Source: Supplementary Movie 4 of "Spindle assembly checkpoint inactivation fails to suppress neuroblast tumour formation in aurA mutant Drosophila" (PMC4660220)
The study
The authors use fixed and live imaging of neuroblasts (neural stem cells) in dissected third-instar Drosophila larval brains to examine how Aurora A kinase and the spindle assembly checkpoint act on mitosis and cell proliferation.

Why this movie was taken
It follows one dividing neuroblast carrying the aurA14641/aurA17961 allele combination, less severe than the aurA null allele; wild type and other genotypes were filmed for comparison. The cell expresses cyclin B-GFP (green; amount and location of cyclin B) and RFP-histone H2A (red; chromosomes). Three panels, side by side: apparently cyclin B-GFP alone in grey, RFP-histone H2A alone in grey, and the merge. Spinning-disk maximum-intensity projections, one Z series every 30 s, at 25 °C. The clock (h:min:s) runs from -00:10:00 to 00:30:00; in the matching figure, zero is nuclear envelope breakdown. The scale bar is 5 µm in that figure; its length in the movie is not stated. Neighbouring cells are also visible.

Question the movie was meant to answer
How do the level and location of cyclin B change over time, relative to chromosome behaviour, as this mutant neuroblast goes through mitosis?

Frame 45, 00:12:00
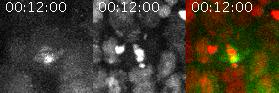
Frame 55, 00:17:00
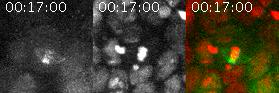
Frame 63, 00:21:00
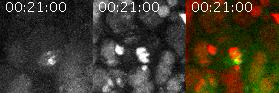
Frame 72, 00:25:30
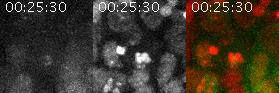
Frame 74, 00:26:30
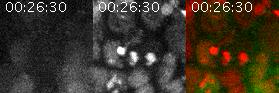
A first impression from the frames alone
Cyclin B is lost in two phases, and slow loss starts more than ten minutes before anaphase with a chromosome still off the plate. Frames: total cyclin B-GFP holds to about 00:12:00, falls slowly to about half by 00:24:00, then collapses to about a tenth by 00:26:30, while neighbours keep their signal. The slow phase begins before the best plate, with a chromatin piece outside it. Known: a satisfied checkpoint normally releases APC/C so that loss begins only minutes before anaphase, and Aurora A also promotes cyclin B destruction independently of the checkpoint. Inference: the slow phase is partial APC/C activity under a leaky or weakening checkpoint (slippage-like), or inefficient destruction. The steep phase is true release. Slippage alone does not explain the late acceleration.

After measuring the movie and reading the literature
Cyclin B falls slowly, then collapses at anaphase
In one Aurora A mutant fly stem cell, cyclin B drains away slowly for about ten minutes, while a bit of chromatin is still outside the main plate, and then disappears quickly as the chromosomes separate; the paper's own graphs already contain similar curves.

First, the limits. Two-rate loss was measured in one cell of this genotype. No movie shows Mad2 and cyclin B together, and there is no proteasome or non-degradable cyclin control, so mechanism is untested.

What is seen is clear. Whole-cell cyclin B-GFP is flat until 12-13 min after nuclear envelope breakdown, falls at about 4% of the starting level per minute to about half at 24 min, then at about 13% per minute to about a tenth at 26.5 min, with anaphase at 25.25 min. The breaks are stable on bootstrap, and the slopes hold for four region sizes and two backgrounds. Two neighbours are flat over 12-24 min; a third dims about 16% and plate H2A about 15%, too little to account for a loss of half.

A chromatin piece lies outside the main mass from 8 min to the last frame before anaphase. It is usually at the plate rim, not at a pole, and is still outside after the steep phase begins, so it does not prevent fast loss. Its attachment is unknown.

Comparison cells pull both ways. Cyclin B reaches 90% of plateau 2.25 min before anaphase in the wild-type cell, 11.25 min here and 11.5 min in the aurA mad2 cell. Early loss without Mad2 suggests a leaky checkpoint is not required and fits inefficient destruction. But that aurA mad2 cell drifts and then falls at one rate of about 8% per minute from about 7 min before anaphase; it lacks the sharp late break, and part of its drift may be optical. It is also the null allele. On the other side, in 1 Mad2 movie of this genotype Mad2 halves by about 10 min and is visible near 18 min, and Fig. 3a cells with mitoses this long keep Mad2 to about 19.5-24 min. Early loss therefore probably overlaps fading Mad2, and a graded checkpoint remains a serious rival.

The source paper plots corrected curves for every cell (Fig. 4b-d), some with visible shoulders, but reports half-times and does not describe two rates. The nearest published result is slow, continuous cyclin B loss with Mad2-positive unaligned chromosomes in cenp-meta neuroblasts; SAC-independent Aurora A-Polo control of cyclin B followed in 2022. What is left is a one-cell description of two rates with off-plate chromatin: real, but a new case of a known kind. Useful next steps: fit two rates to the Fig. 4 curves, and co-image Mad2 and cyclin B.

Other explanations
A. Graded or leaky checkpoint, partial APC/C activity as Mad2 fades. For: the Mad2 timing above (different cells); precedent in cenp-meta neuroblasts. Against: early loss in 1 of 1 aurA mad2 cells, although that cell does not have the same shape, so this is not refuted. About 0.3 alone; a mixture is likely.
B. Classical slippage. Against: strong acceleration, two compact chromosome masses, no lagging chromatids reported by the paper. About 0.05.
C. Bleaching, focus or projection as main cause. Against: flat 2-12 min baseline and two flat neighbours. For: up to about 15% dimming of one neighbour and of plate H2A. About 0.05.
D. One-rate decay. Rejected: fractional loss rises from about 5% to about 40% per min (inferred).
E. The off-plate piece keeps the checkpoint partly on and so sets the slow phase. Against: it is still outside when the steep phase starts at 23-24 min. Its attachment is unknown and it may be a small chromosome at the plate rim. About 0.1.

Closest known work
Nearest, opened: PMC4058087: cenp-meta Drosophila neuroblasts lose GFP-cyclin B slowly and continuously before anaphase with Mad2/BubR1 on unaligned kinetochores; WT onset 2.9 min before anaphase. Same cell type, reporter and slow loss with unaligned chromosomes; differs in gene, in being continuous rather than two-rate, and in giving aneuploid daughters.
PMC4660220 (source, opened): same cell and plotted curves. Left as new: the explicit two-rate description, and off-plate chromatin during both phases, in one cell.
PMC9009772 (opened by passages): Aurora A activates Polo for timely, SAC-independent cyclin B destruction in neuroblasts; no two-rate analysis in passages read.
PMC6706241 (opened by passages): cyclin B loss continues through anaphase.
Abstract only: PMC7098889, PMC6416240. Not available: PMC3836401, PMC2806589; the graded checkpoint is known here only as cited in PMC4058087.

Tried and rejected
Bleaching or dimming as main cause (two of three neighbours flat; third about -16%). Clipping as cause (works the other way). Region and background choice. Fits with one or two breaks. Spindle-only loss (cytoplasm falls too in this cell; not clearly in aurA mad2). Mutant-only acceleration (WT also appears to accelerate, weakly supported). aurA null early slope (neighbour dims to about 0.72, background region unsuitable) was not used. WT cytoplasm region too noisy.

